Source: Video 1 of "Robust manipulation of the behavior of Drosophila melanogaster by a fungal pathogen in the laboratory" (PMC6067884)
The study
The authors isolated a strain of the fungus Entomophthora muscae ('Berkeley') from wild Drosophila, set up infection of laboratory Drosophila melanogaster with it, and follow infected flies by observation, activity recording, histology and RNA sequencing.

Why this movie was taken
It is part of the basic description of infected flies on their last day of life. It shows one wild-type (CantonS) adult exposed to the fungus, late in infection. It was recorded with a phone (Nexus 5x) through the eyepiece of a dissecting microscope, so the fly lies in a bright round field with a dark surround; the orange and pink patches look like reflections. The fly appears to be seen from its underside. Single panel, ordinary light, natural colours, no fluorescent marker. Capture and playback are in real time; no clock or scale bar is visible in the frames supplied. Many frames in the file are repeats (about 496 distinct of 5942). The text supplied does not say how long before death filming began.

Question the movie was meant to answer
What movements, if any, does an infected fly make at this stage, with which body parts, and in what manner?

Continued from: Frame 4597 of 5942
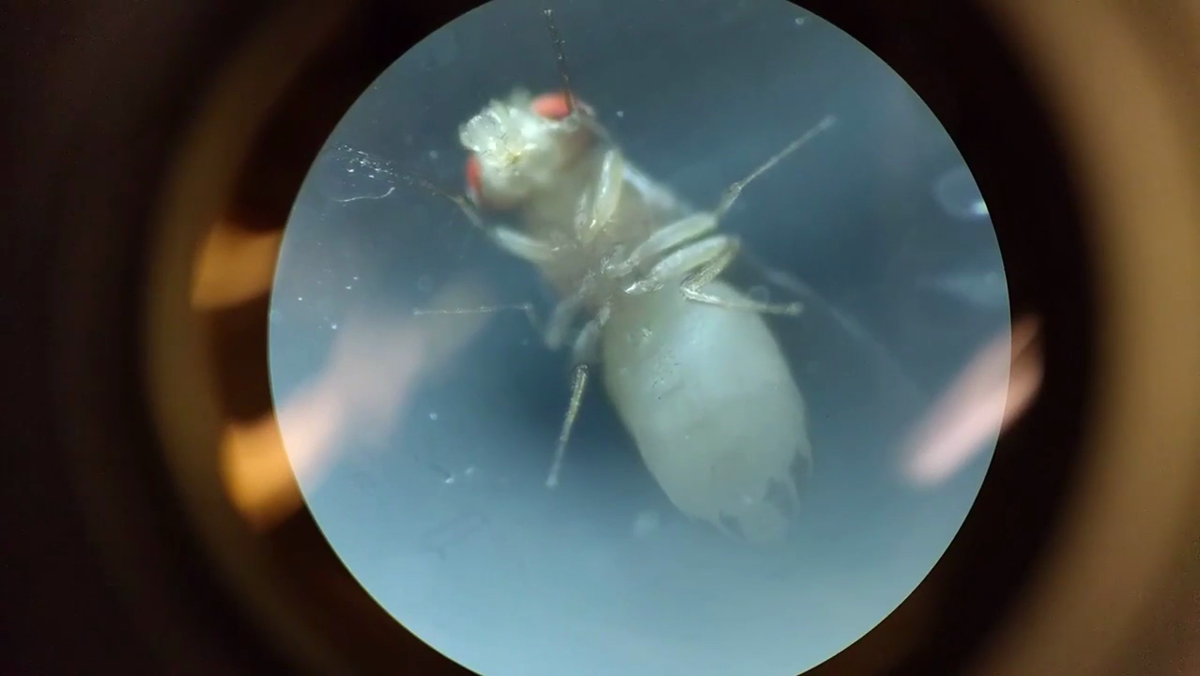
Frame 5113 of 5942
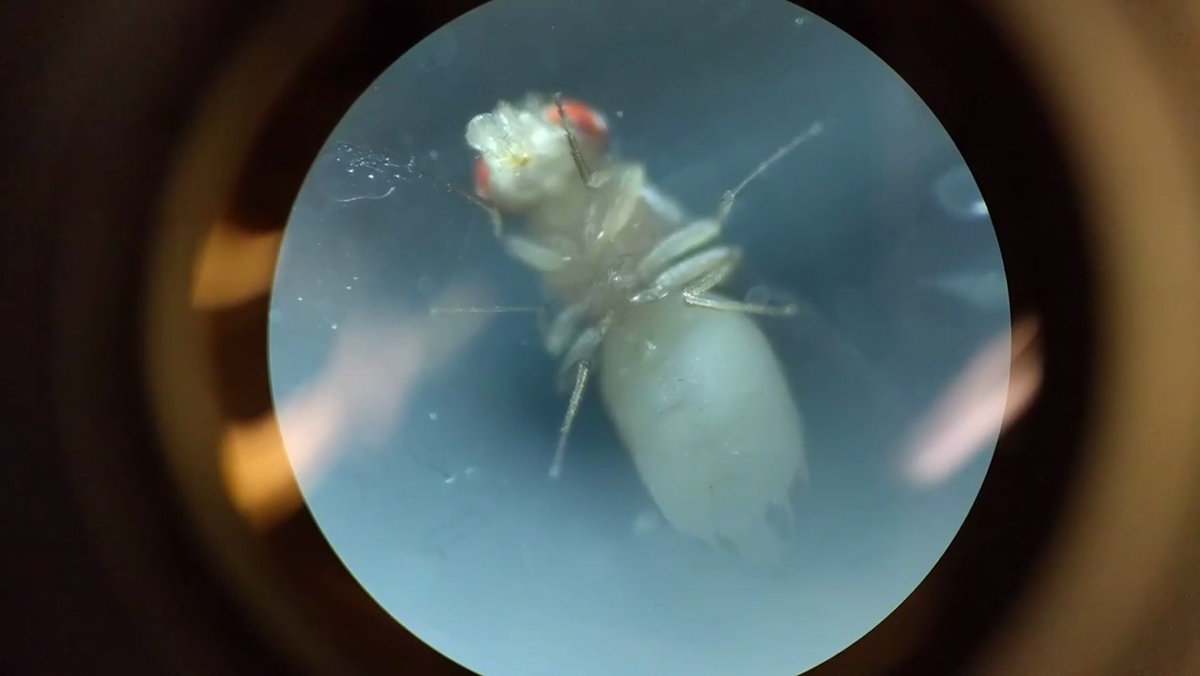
The fly keeps stepping with one foreleg while the other slowly folds back across the eye. The foreleg that began to swing earlier slides back toward the body over tens to hundreds of frames, then is thrown forward again within about 10, at least twice; once, its foot lifts right off the surface. The repeated slow slip and fast reset suggest that thoracic protractor commands still work but that each foothold fails under load, through weak grip, flexor pull or both.

The opposite foreleg's slender outer segments slide past the eye in small, steady increments until they lie across it. Because its upper leg and the head shift far less, the withdrawal must involve bending within the leg, probably at the femur-tibia joint. Tibial flexor activity could pull it in, but fading extensor tone would also fit.

Both middle tarsi, which had held their places, now slip slightly toward the body. In the second half the head jerks and turns enough to expose more of one eye, yet the labellum keeps its place on the surface through every jerk. The head is therefore moving around a probably held tip rather than the proboscis adopting a posture. No conidiophores appear.

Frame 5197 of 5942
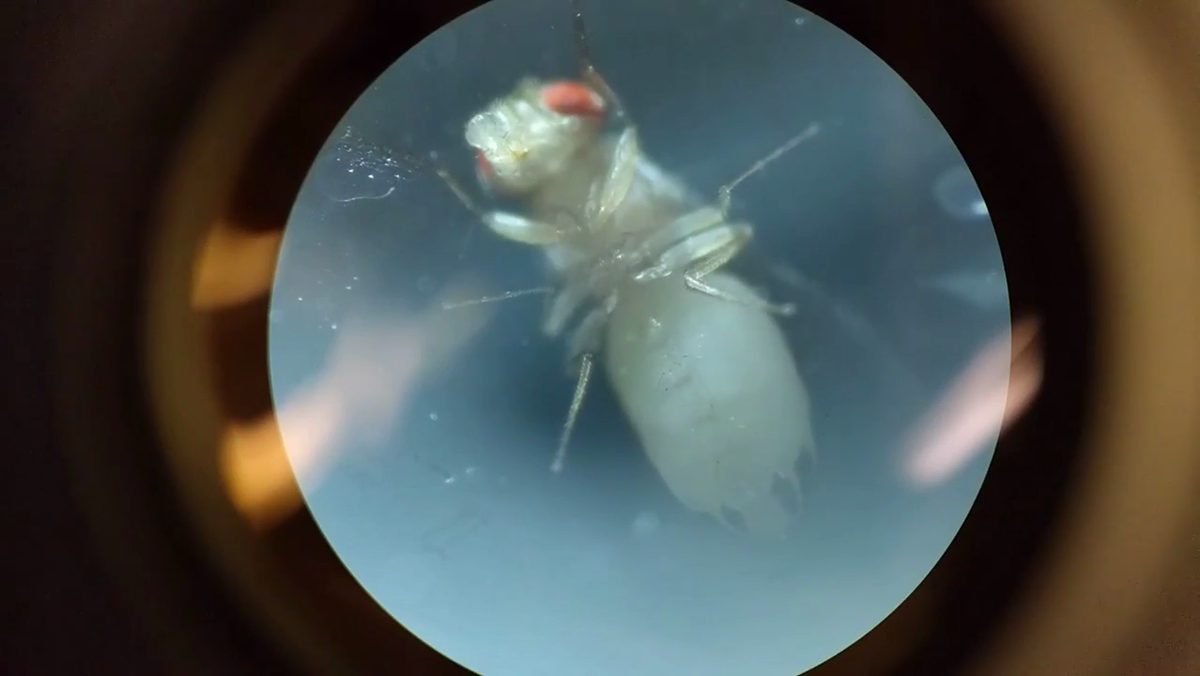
The fly now swings its second foreleg, so quick leg commands reach both sides of the front thoracic segment. This leg first continues its slow withdrawal across the eye. Then, within about 10 frames, the femur rotates to lie beside the head and carries the tibia and tarsus out ahead of it. The movement of the femur itself points to muscles at the leg base, probably promotors or coxal extensors, rather than the knee alone. Slow withdrawal followed by fast protraction is the same pattern the other foreleg showed, and resembles a stalled step or reaching for a foothold.

Near the end, that other foreleg also shifts forward again and its tibia extends outward. The head and abdomen tip end slightly farther forward, reversing the earlier rearward drift, so the body is probably being moved by muscle rather than only sagging. The middle and hind feet barely move, so coordinated walking is still missing.

The labellum stays where it was on the surface as the head moves forward past it. It kept its place during rearward drift too, which makes passive contact alone less likely and adhesion more so. No conidiophores have emerged.

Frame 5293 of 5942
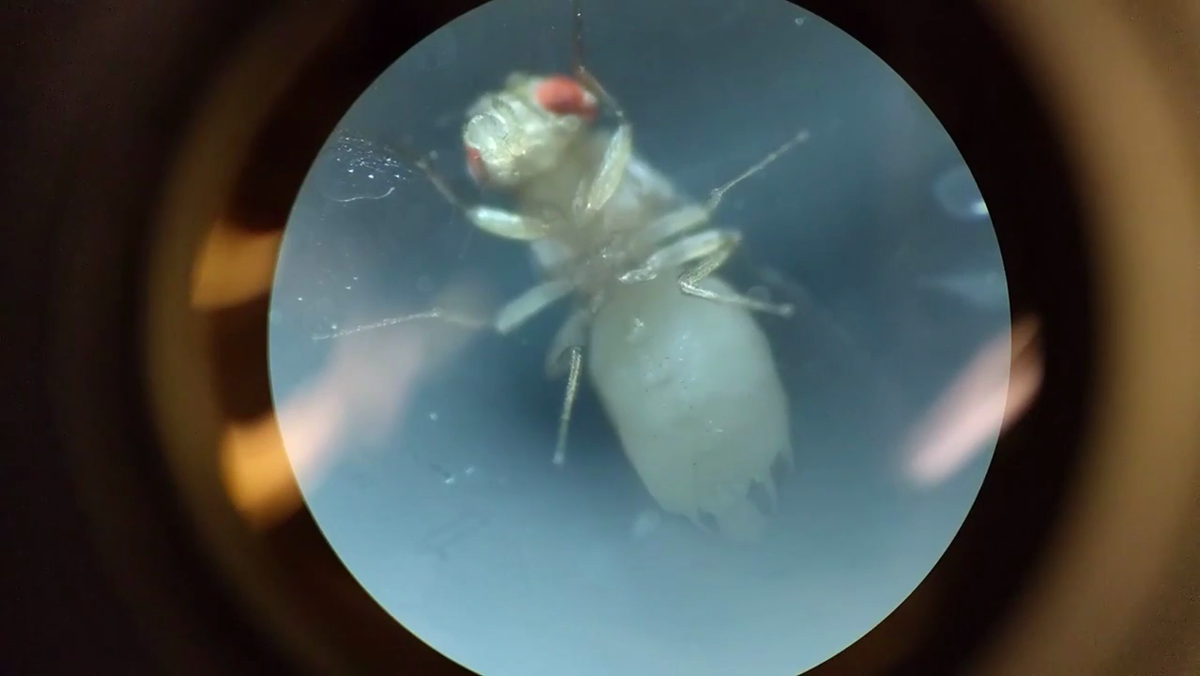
The fly now steps with a middle leg, so its remaining motor activity is not confined to the forelegs. Within about 10 to 20 frames, the femur swings out from the thorax and carries its previously planted tarsus well outward to a new foothold, where it stays. So large a displacement implies active abduction and leg extension; whether the foot lifted is unresolved.

The diagonally opposite foreleg meanwhile withdraws across the eye, then swings forward about 40 frames later, repeating its earlier cycle. The foreleg on the stepping side swings about 20 frames after that. In healthy flies, the middle leg and the opposite foreleg belong to the same tripod and normally swing nearly together (PMC7932689). Here they move in succession and the hind feet barely shift, suggesting that thoracic circuits still generate leg commands but coordinate them poorly, although weak muscles or poor grip could also disrupt stepping.

After the middle-leg step, the body shifts toward that foot and slightly forward, probably pulled by these legs. The labellum again keeps its place while the head moves, as a held tip would, and no secretion is visible. No conidiophores show.

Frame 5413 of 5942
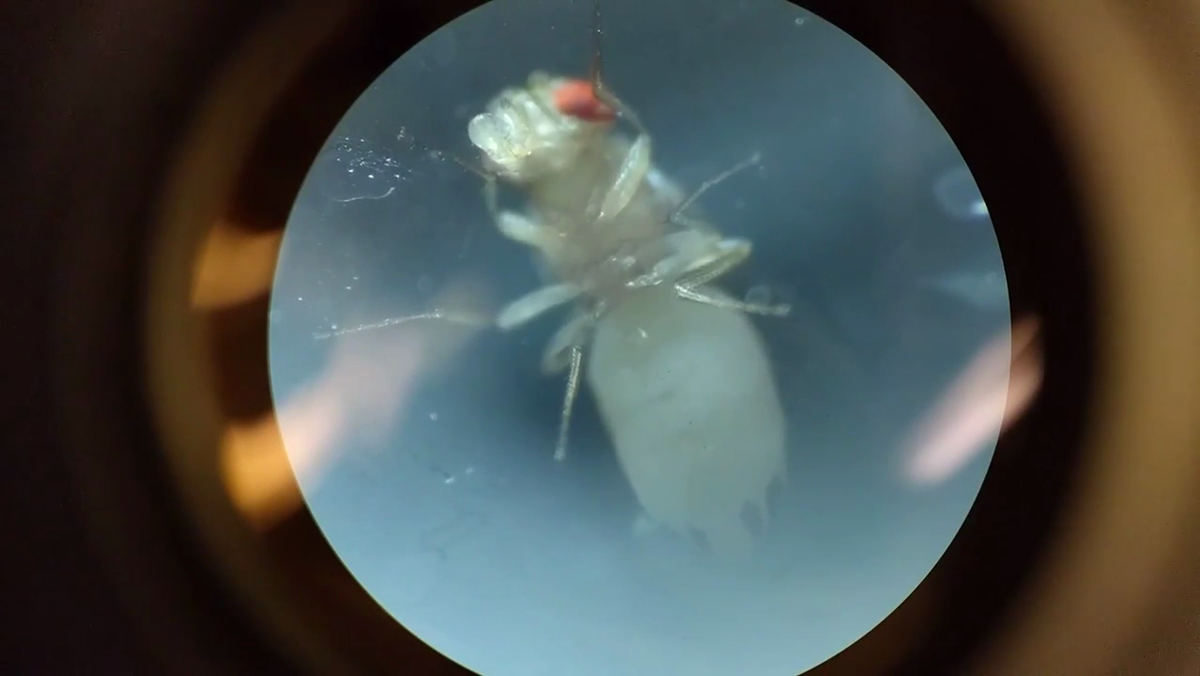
The fly now repeats its foreleg cycle while the other middle leg loses its foothold. The foreleg draws across the eye, swings forward, withdraws and swings forward again roughly 40 frames later, then starts back. This recurrence strengthens the case for an oscillating thoracic motor command, though one that never engages the other legs as a gait. The middle foot that has just stepped holds firmly. On the opposite side, the middle foot that has not stepped slides steadily toward the body as its knee draws in, by nearly half the head's width, probably through weak tarsal grip, flexor pull, or both.

Over the planted feet the body pivots a little, swinging the head away from the foreleg on the far-eye side as that leg's knee draws inward.

The far eye disappears and the labellum emerges as a rounded knob beyond the face. Head rotation explains part of this, but the labellum keeps nearly the same place while the near eye moves away. The head is probably being drawn off a held tip, so that the proboscis is stretched out, although active extension could contribute. No secretion or conidiophores are visible.

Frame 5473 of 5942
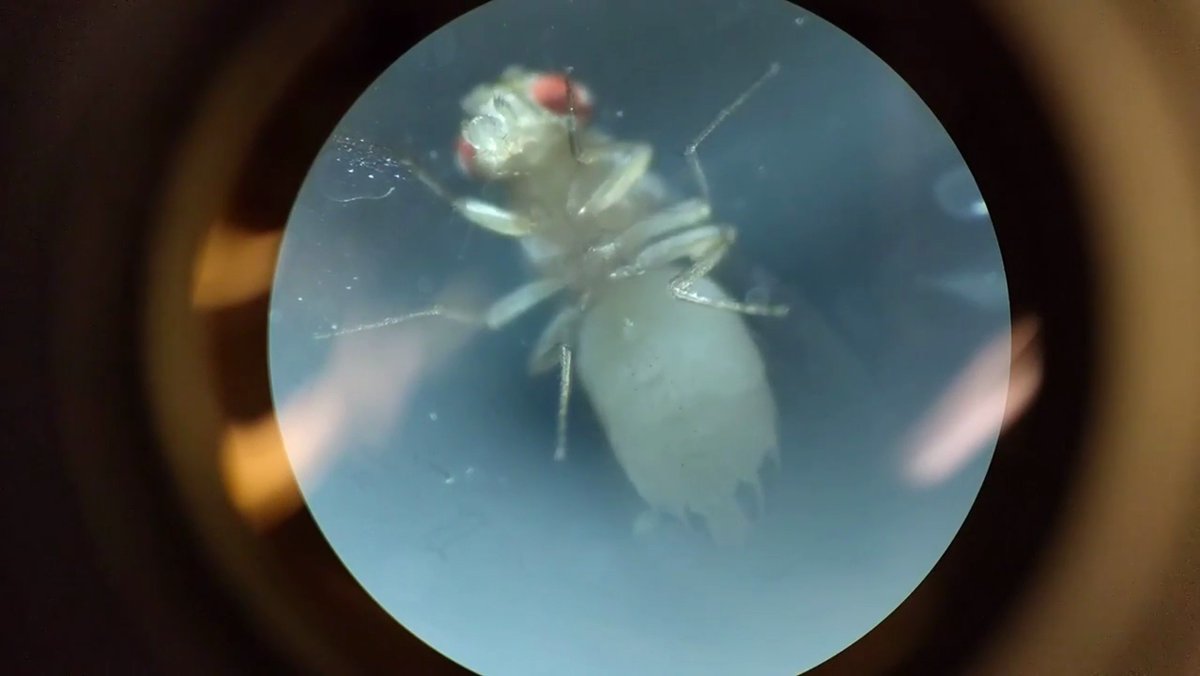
The fly now swings two legs almost together. For about 40 frames only slow creep is visible, with the cycling foreleg withdrawing across the eye. Then within about 10 frames the opposite foreleg, until now folded, extends forward and outward, and the middle leg diagonal to it swings its femur out and plants its tarsus well ahead. These belong to one tripod, so thoracic circuits can still pair legs appropriately, and the earlier reading of poor coordination was too strong. The tripod's hind foot stays planted, so it is still not a full gait.

The body then shifts toward the extended foreleg and the head rolls back, exposing the far eye. Through this the labellum barely moves, although the near eye travels clearly past it. It also kept its place when the head moved the opposite way, which strengthens the case that its tip is held on the surface, probably by adhesion. Offsetting head roll and translation could mimic this, and no secretion is visible. The legs may be straining against that anchor.

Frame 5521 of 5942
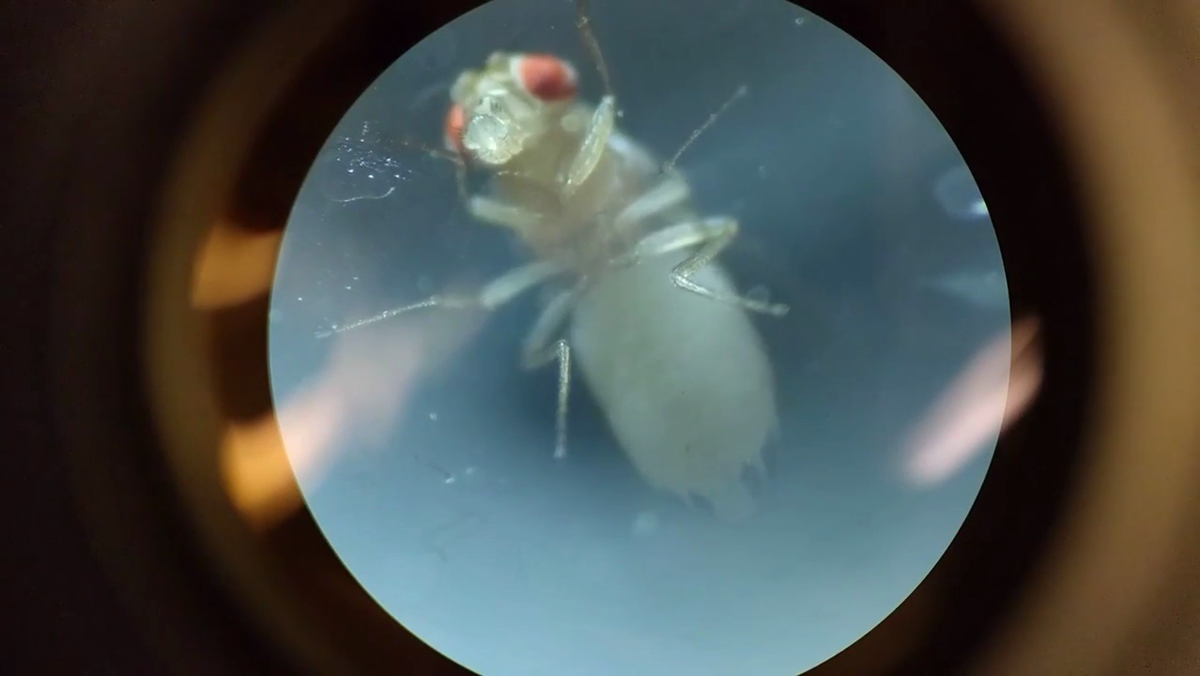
The fly drives its foreleg through faster cycles. The leg swings forward from across the eye within 8 frames, withdraws over about 16, then swings out again within the next 16. Earlier withdrawals were slow enough to be fading extensor tone, but one nearly as fast as the swing favours alternating bursts of protractor and retractor commands from the thorax.

The other legs do not share this rhythm. The opposite foreleg folds at the knee while its tarsus stays near its foothold, and the middle foot that had just stepped slides back toward the body. The abdomen rocks sideways and returns over planted hind feet, so the leg forces turn the body more than they carry it.

Early on, the head shifts forward and exposes more of the far eye, yet the labellum again barely leaves its place. It has now stayed put through head movements in several directions, which is best explained by a held tip with the fly possibly pulling against it, though head roll still contributes and no secretion is visible.

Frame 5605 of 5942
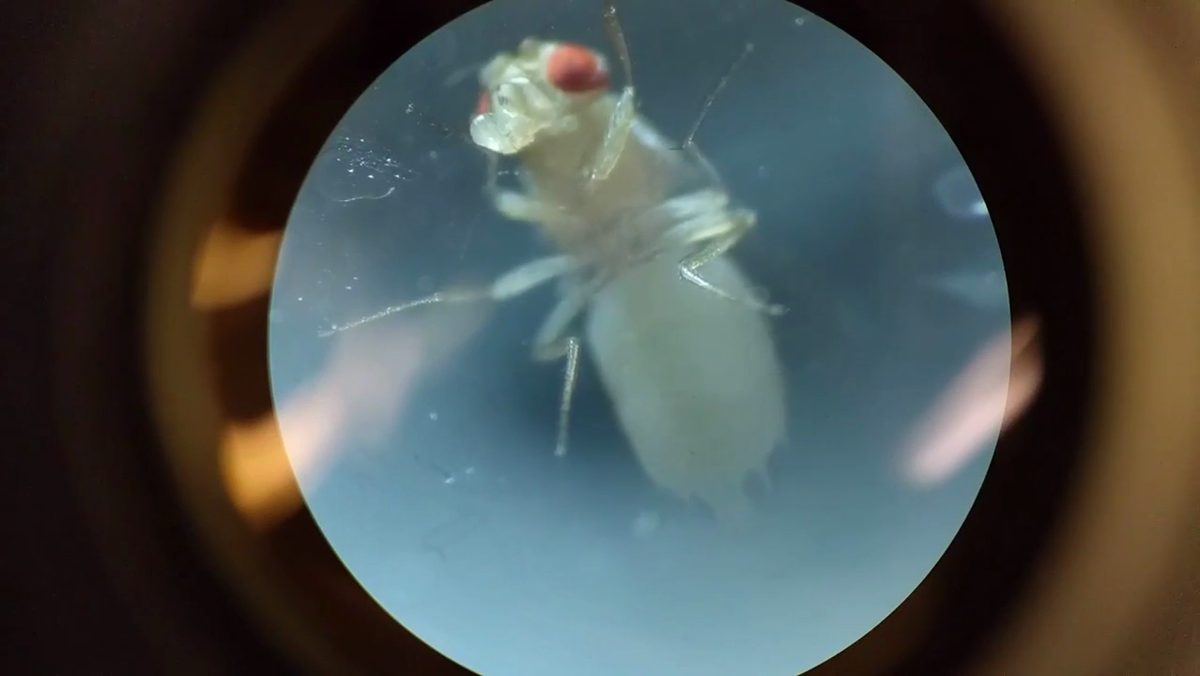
The fly pulls its head away from a proboscis tip that stays put, the strongest sign yet of attachment. The head first drops slightly rearward, then ends forward and toward the cycling foreleg, while the labellum barely leaves its place. In the last 14 to 28 frames it emerges past the face as a smooth rounded knob. Adhesion holding the tip while the head draws the proboscis out would do this, though active extension plus head roll could contribute, and no secretion is visible.

The foreleg completes about two more swing-and-withdrawal cycles, the latest swing coinciding with that head movement, so its push or pull may help load the anchor. The middle leg on its side steps outward, and the opposite foreleg follows about 14 frames later, refolding almost at once. These last two share a tripod, so their pairing persists but is loose. The hind feet stay nearly planted, so thoracic circuits still command steps without carrying the fly away.

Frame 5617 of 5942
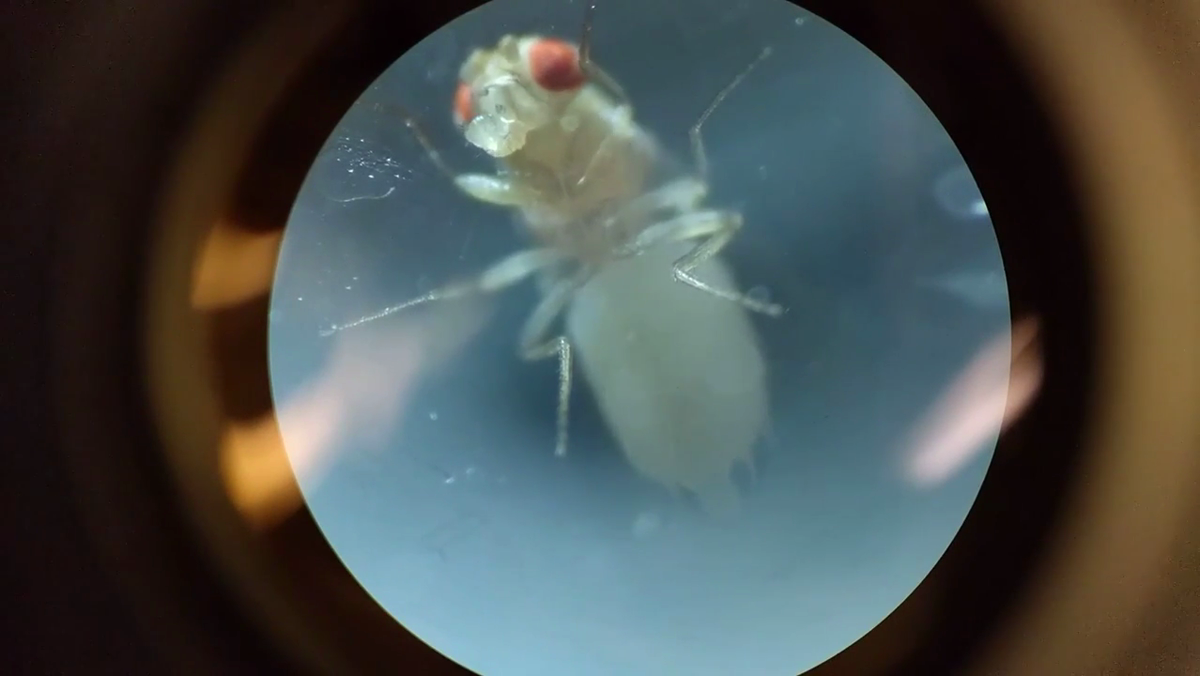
The fly now moves its two forelegs in opposite directions, as in walking. The folded foreleg swings its femur outward and extends its tibia ahead of it, while the cycling foreleg withdraws to the edge of the eye. The middle leg diagonal to the extending foreleg shifts its tarsus slightly outward at the same time, so tripod partners are again recruited together. The switch is too quick for this recording to resolve, which favours coordinated motor bursts from the thorax. Both hind feet and the other middle foot stay planted, so the output is still only part of a gait.

The head, thorax and abdomen shift toward the extended foreleg, probably by leg push and pull. The labellum barely follows and ends back in front of the face, with its lobes visible. Because both eyes move the same way by a similar amount, head translation now explains more than roll, strengthening the case for a held tip. Compensating proboscis movement remains possible, and no secretion is visible.

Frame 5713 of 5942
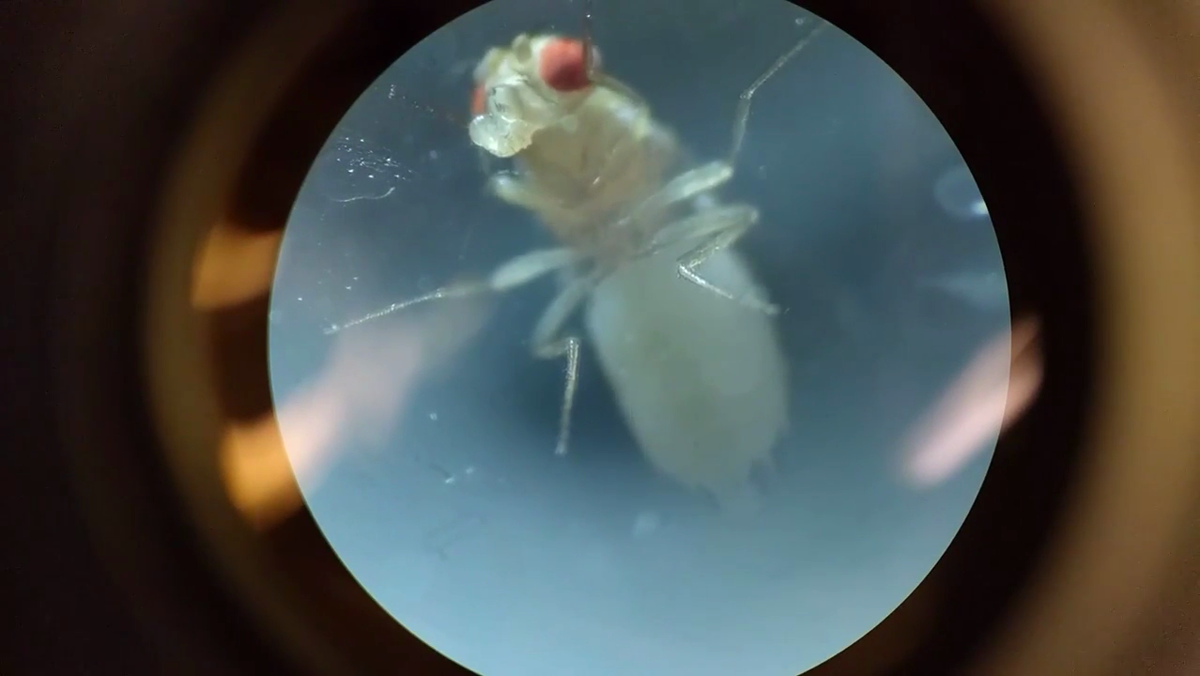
The fly steps strongly with one middle leg while its proboscis tip stays put, so it still generates useful leg force but goes nowhere. The middle foot first slides toward the body; then, within about 16 frames, the femur swings out and carries the tarsus to a farther foothold. The cycling foreleg on that side swings forward earlier and is withdrawing by the time the middle leg swings. In walking flies, neighbouring legs on one side normally alternate like this, so that part of thoracic coordination may survive. The diagonal foreleg instead folds at its knee, so the tripod pairing fails this time, and both hind feet stay planted.

After the step, the thorax and both eyes shift toward the new foothold, but the labellum hardly moves and ends protruding past the face. The proboscis is thus drawn out between the moving head and a held tip, although active extension could contribute; no secretion is visible.

